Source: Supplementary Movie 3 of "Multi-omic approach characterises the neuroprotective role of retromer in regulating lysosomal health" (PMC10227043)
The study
The authors compare wild-type human H4 neuroglioma cells with cells lacking VPS35, a core part of Retromer (a protein complex that sorts membrane proteins in the endosome-lysosome network), and with rescued cells. They use proteomics, RNA sequencing and microscopy to examine lysosomes.

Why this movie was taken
It is part of the live imaging of autolysosomes (lysosomes fused with autophagosomes), and shows a wild-type cell as the reference for VPS35 knockout cells. The cell was co-transfected with LAMP1-GFP (late endosome and lysosome membranes) and mCherry-LC3 (autophagosomes and autolysosomes). This file shows the mCherry channel only, in red, in one panel; the GFP and merged views are separate movies. Spinning disk confocal, 37 °C, about 2 frames per second according to the methods. The printed clock runs from 0:00:00 to 0:05:00, read as 5 min. Scale bar 5 µm. Cells were filmed in either amino acid-free starvation medium or full medium; which one was used here is not stated.

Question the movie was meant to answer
How do the mCherry-LC3 compartments of a wild-type cell behave over time, in shape, number and position?

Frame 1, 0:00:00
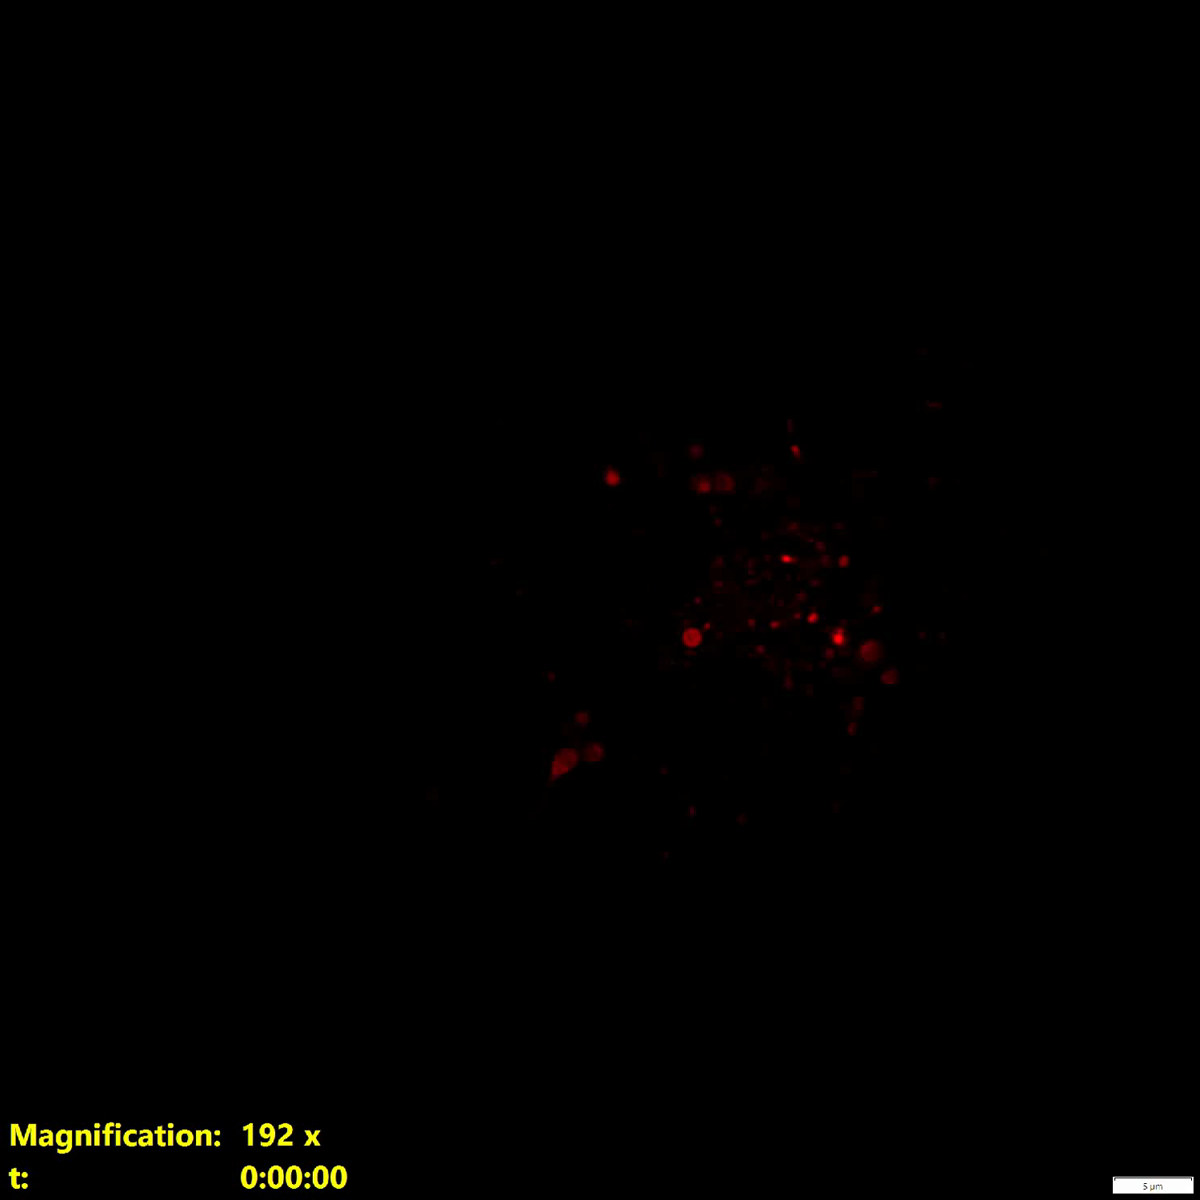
This neuroglioma cell is recycling its own cytoplasm by autophagy. In this pathway, known from other work, LC3 is lipidated onto both faces of a growing autophagosome. After fusion with a lysosome, the LC3 trapped inside enters the acidic lumen while the protease ATG4 strips it from the outer face. mCherry tolerates acid and resists degradation, so it marks autolysosomes as well as autophagosomes. Retromer normally retrieves membrane proteins from endosomes and so helps keep lysosomal composition in order. This cell has VPS35, and its compartments set the baseline for the knockout.

At the start the cell already holds a mixed population. Dozens of small puncta, about 0.5 µm or less, crowd a region roughly 10 µm across, probably the perinuclear area where dynein gathers lysosomes. Larger bodies of 1–1.5 µm lie mostly around its edge and farther out. A filled look does not settle what they are: the companion LAMP1 view of this cell shows a complete LAMP1 rim around one outlying body, an autolysosome, but none around the bright round one on the cluster's flank, perhaps an unfused autophagosome. The outlying autolysosome tapers into a very faint process that leads away from the cluster; LAMP1 shows it as a membrane tubule of 5–6 µm, so this autolysosome is already tubulating.

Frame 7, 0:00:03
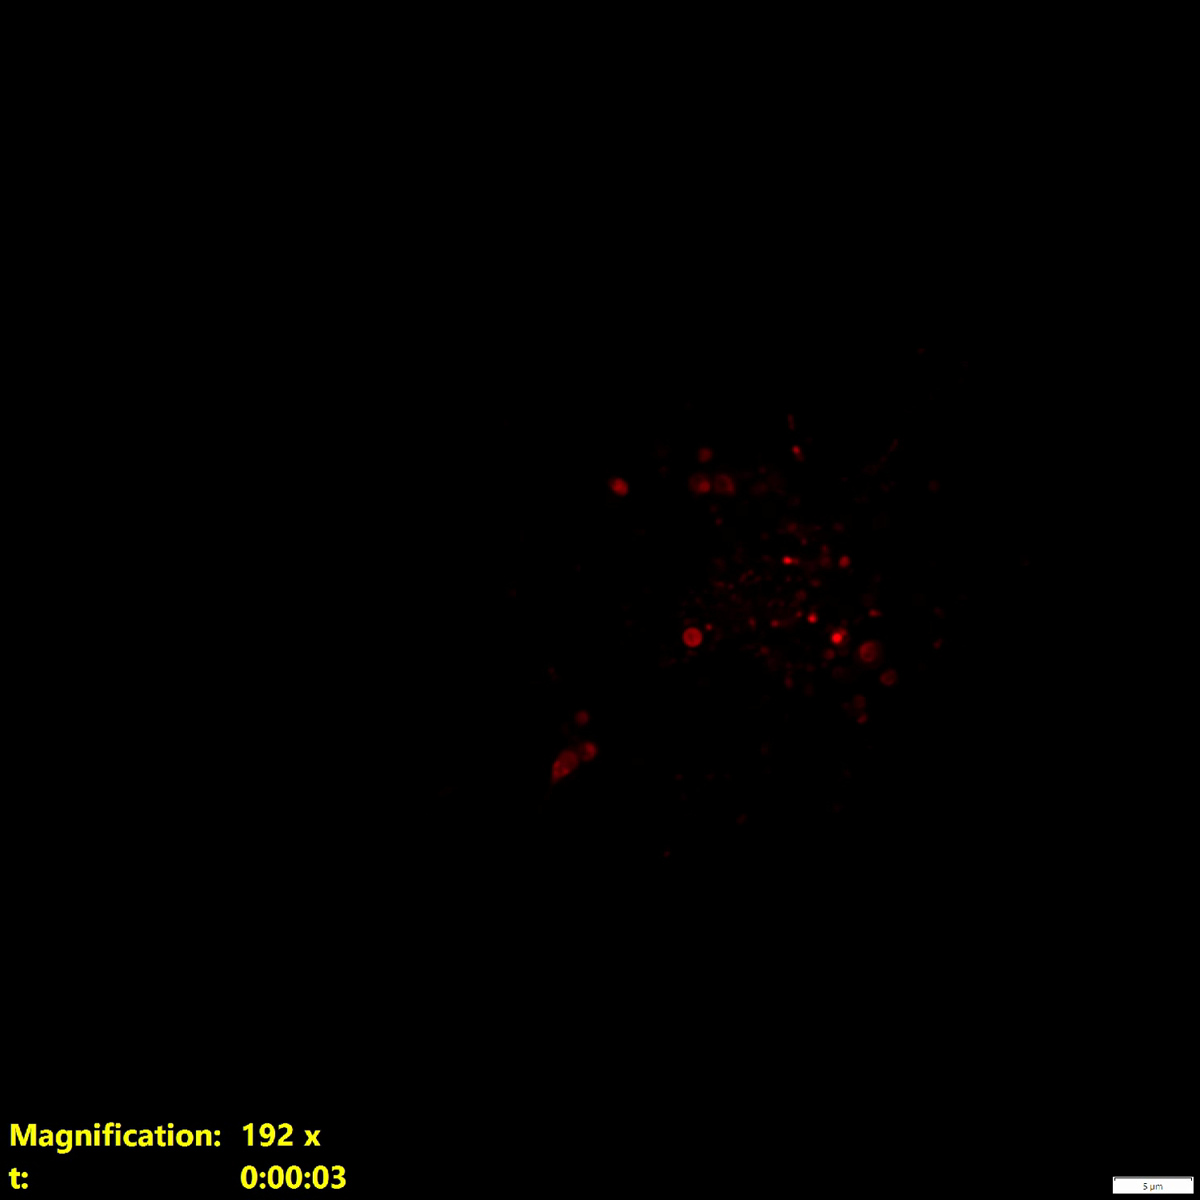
The cell moves its autophagic compartments selectively: most of the larger bodies stay put while a few travel, as expected if only some are engaged by motors at any moment. A bright body outside the central cluster shifts about 0.7 µm toward it over 3 s, mostly after the first second, and a dimmer neighbour moves a similar distance. Directed movement at this speed, roughly 0.2–0.3 µm/s, probably means slow microtubule transport, though drift with the surrounding cytoplasm is possible. A faint, elongated carrier at the periphery appears to travel inward several times faster, which would fit dynein; its length could be motion blur or a true tubule.

The tapered autolysosome keeps its tubule: the mCherry-LC3 signal in it is only a few per cent of that in the body but follows the same line from tip of taper outward as LAMP1 does, at an almost unchanged length. A smaller compartment beside it closes about 0.3 µm and now abuts it. Both outlines remain distinct, so this is contact or overlap, not demonstrated fusion. Small puncta jitter, and some faint ones vanish, perhaps by leaving the focal plane.

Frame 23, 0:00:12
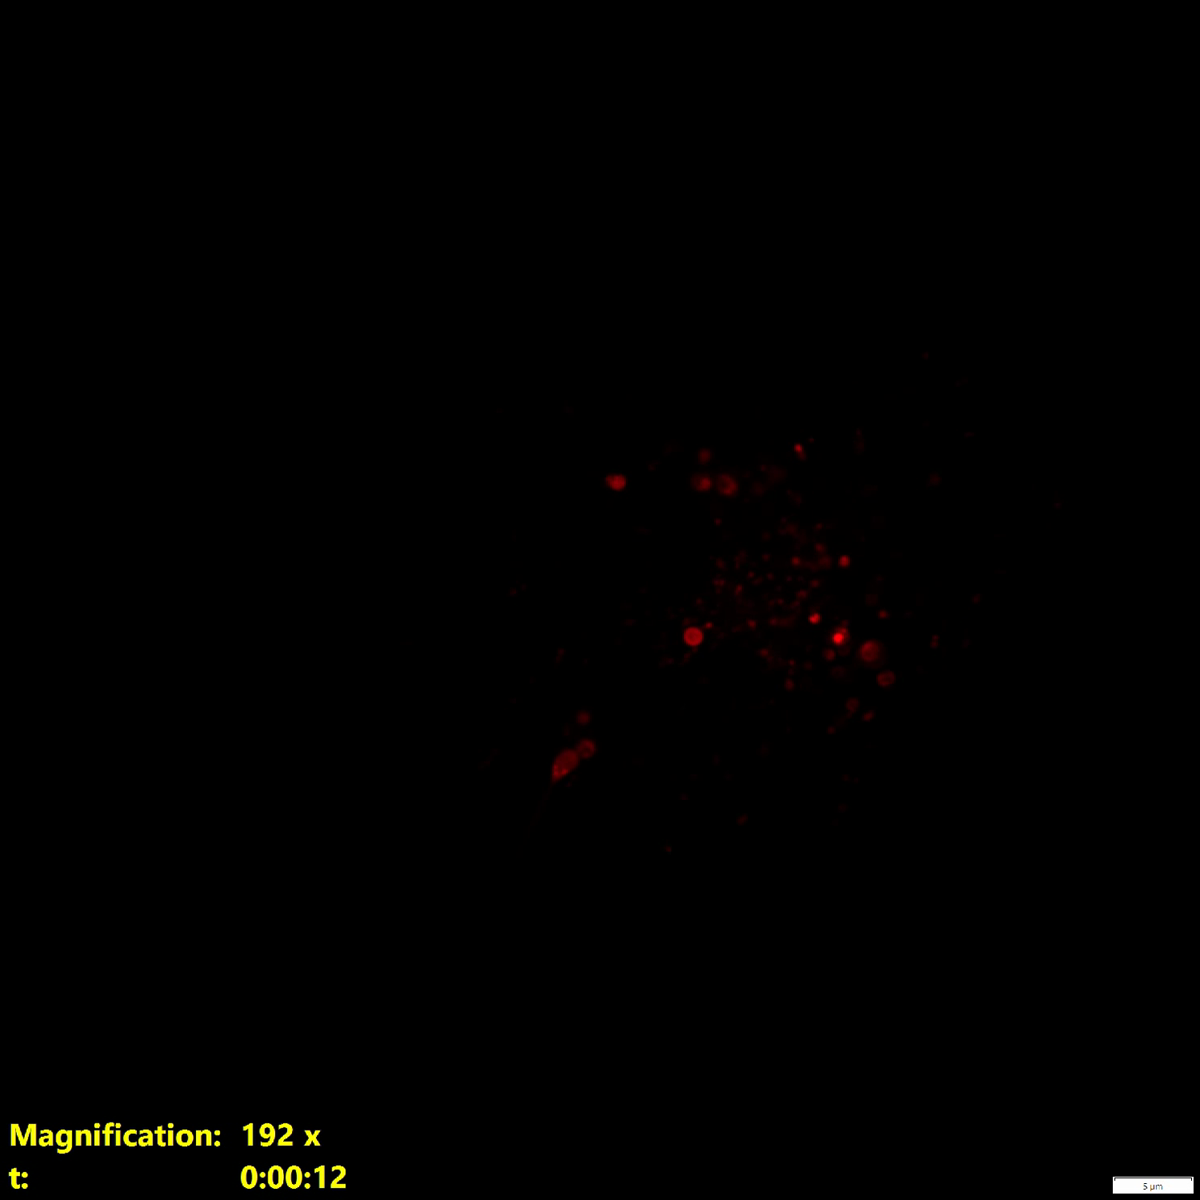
The cell moves at least one large autophagic structure back and forth rather than steadily inward. The bright body outside the central cluster travels farther toward it until about 6–7 s, then reverses and ends roughly 1 µm back, close to where it began. This weakens the earlier suggestion of slow inward transport. Switching between dynein and kinesin is the likely cause, though a tether to moving cytoplasm could also do it. Its lobed outline has a partner: the companion LAMP1 view shows an LC3-rich compartment pressed against a second one that is rich in LAMP1 and poor in LC3, the two travelling together without mixing.

Most other large bodies hold position. The tapered autolysosome and its neighbour remain separate outlines, so contact has lasted several seconds without visible fusion. Its tubule is now easier to see, a straight, weakly labelled process about 5 µm long in mCherry by 12 s that matches LAMP1. Below the cluster, two small compartments rearrange and move slightly apart. One of the brightest central puncta fades over several seconds after about 9 s, probably by leaving the focal plane, since lysosomal acid barely quenches mCherry.

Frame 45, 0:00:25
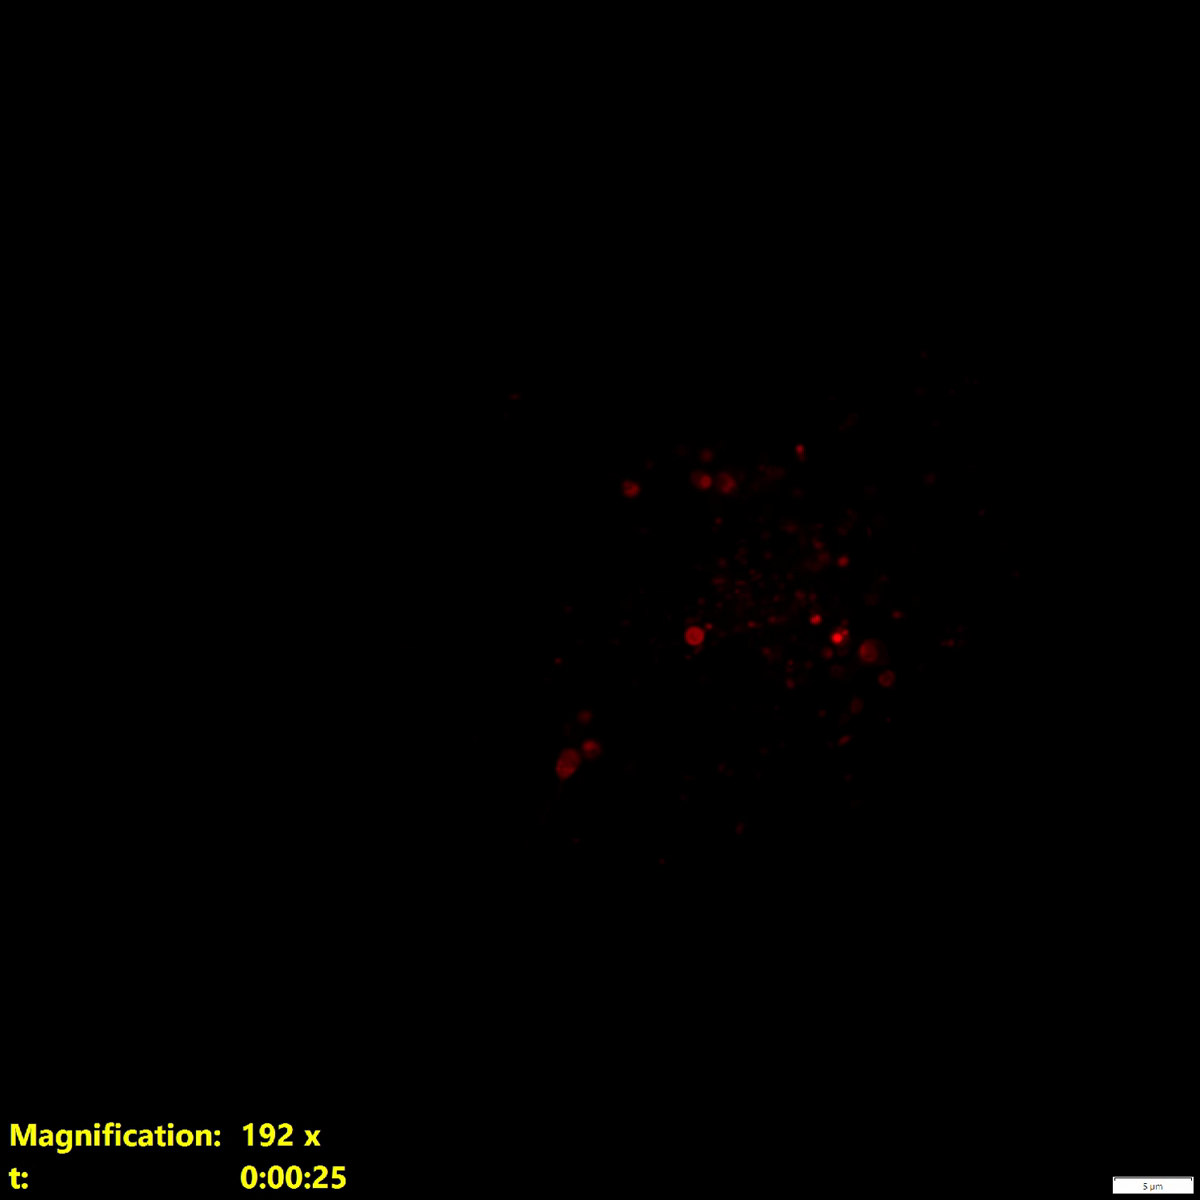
The cell lengthens the tubule of its tapered autolysosome. In LAMP1 it grows from about 6.5 to 8 µm by 25 s, away from the cluster, as steady pulling along a microtubule would do, probably by kinesin. The body meanwhile loses its taper from about 22 s and becomes a smooth ovoid, and mCherry in the process gets fainter. Rounding here therefore does not mean that the pull was released; more likely the tubule's broad base has been drawn out into a narrower neck. The body that touched it moves slightly away, so their contact ended without visible fusion.

The cell also keeps most of its large compartments anchored while single ones start and stop independently. The bright body outside the central cluster drifts slightly farther out until about 16 s, then turns again and moves roughly 1.3 µm toward the cluster by 25 s, pausing once. This second reversal fits alternating dynein and kinesin pulling. Neighbouring bodies barely move, so bulk cytoplasmic flow is less likely. Below the cluster, a small carrier travels about 2 µm, mostly between 14 and 18 s, then stalls. The number of large bodies is essentially unchanged.

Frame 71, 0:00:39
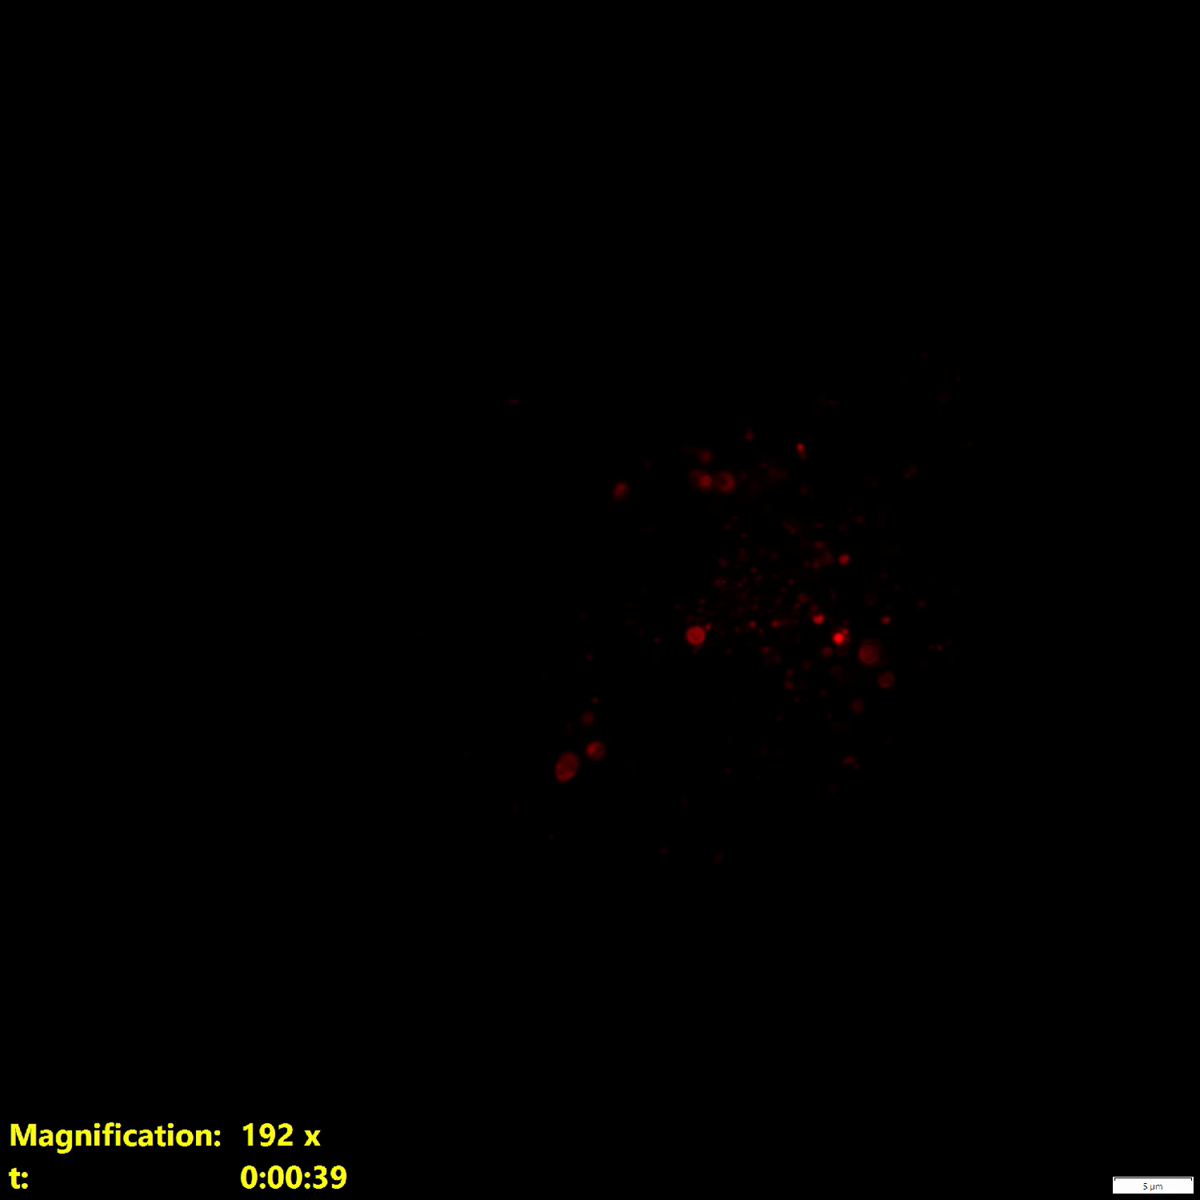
The cell keeps its largest autophagic compartments in place while smaller carriers move in short runs, some outward. Far below the cluster, a faint carrier travels about 2 µm away from it, mostly at roughly 0.3 µm/s between 27 and 32 s, then slows. Another small one closer in also moves outward in two steps separated by a stall, while a punctum on the cluster's flank shifts inward by about 0.7 µm. Opposite directions at similar times argue against bulk flow and fit kinesin and dynein acting on different cargoes, although motors are not visible here.

The restless outer body pauses for about 7 s, then moves 0.5 µm outward and elongates by 39 s, probably as force is applied again. The formerly tapered autolysosome stays ovoid but its tubule keeps growing, to 10–11 µm in the companion LAMP1 view; mCherry now shows only scattered traces of it, so most LC3 signal stays in the body. Its neighbour edges farther away without fusing. Above the cluster, two adjacent bodies also stay separate; one has a dimmer centre, perhaps unlabelled cargo surrounded by LC3, or LC3 still on a membrane.

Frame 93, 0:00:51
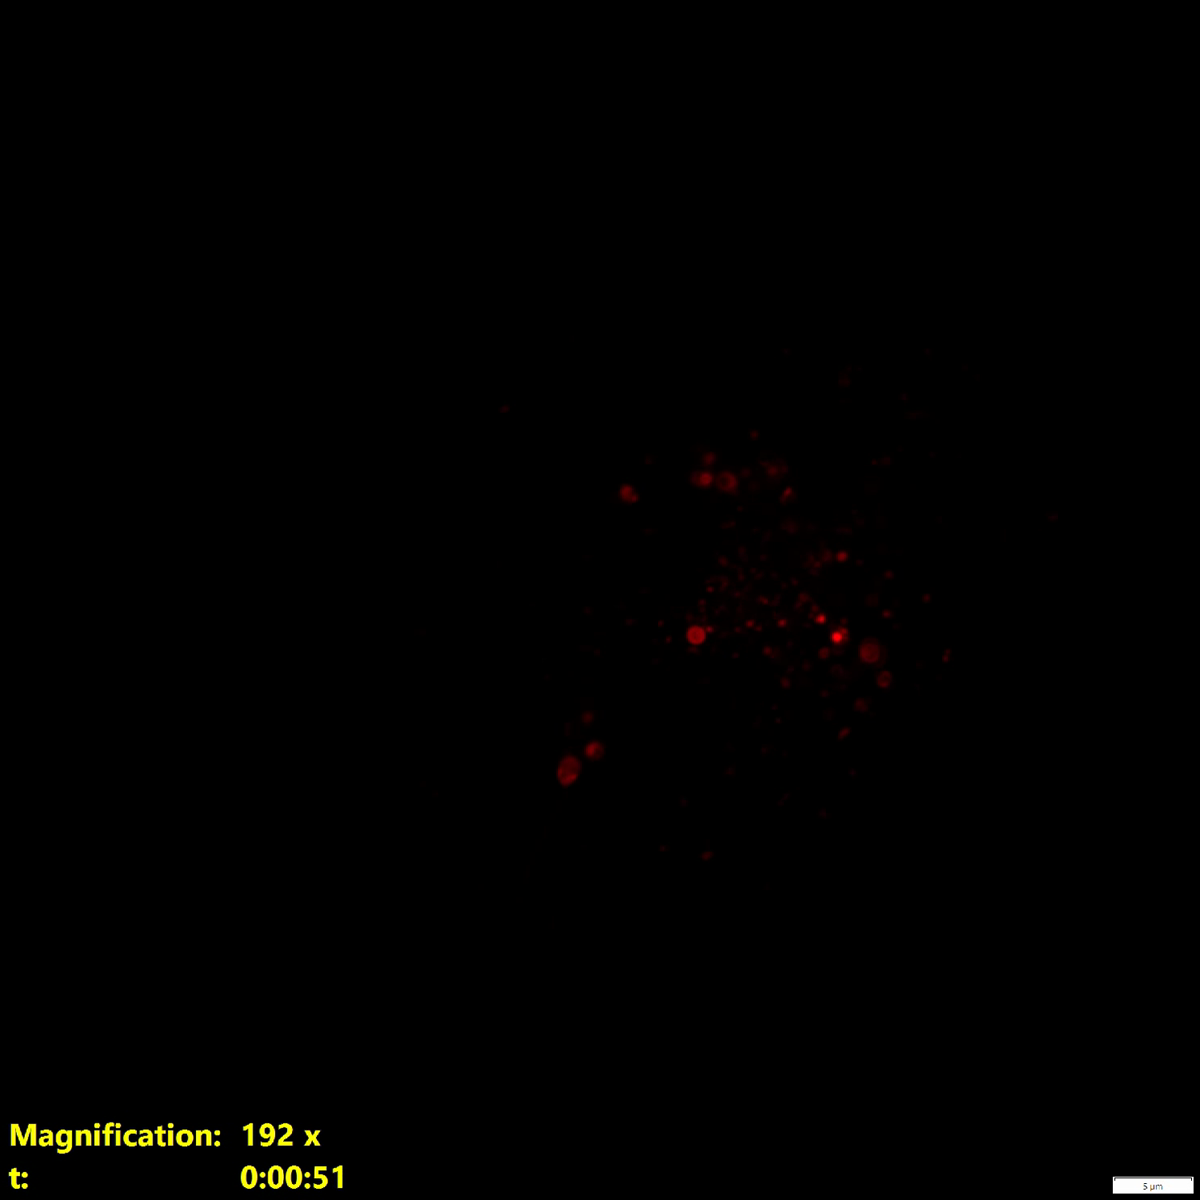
The cell now pulls two small autophagic carriers inward, in short runs separated by pauses. One above the cluster barely moves until about 45 s, then travels nearly 3 µm toward it, fastest around 47–50 s at roughly 0.6 µm/s, stretching along its path. Below, a carrier, probably the one that stepped outward earlier, jumps about 1.4 µm between 41 and 44 s, then creeps closer to the cluster. These converging runs and that reversal fit dynein taking over from kinesin on individual cargoes; bulk flow would not do this.

The restless outer body also turns back, drifting about 0.5 µm inward and becoming bilobed by 49 s. The companion LAMP1 view shows why: the LAMP1-rich compartment docked on the LC3-rich one has rolled round to its other side, and the two still do not mix.

The ovoid autolysosome holds its tubule steady at about 10 µm in LAMP1, a fine, dim line in mCherry. Pull and resistance seem balanced for now. Other large bodies stay anchored and separate, and the round one on the cluster's flank keeps the same nearly filled look throughout.

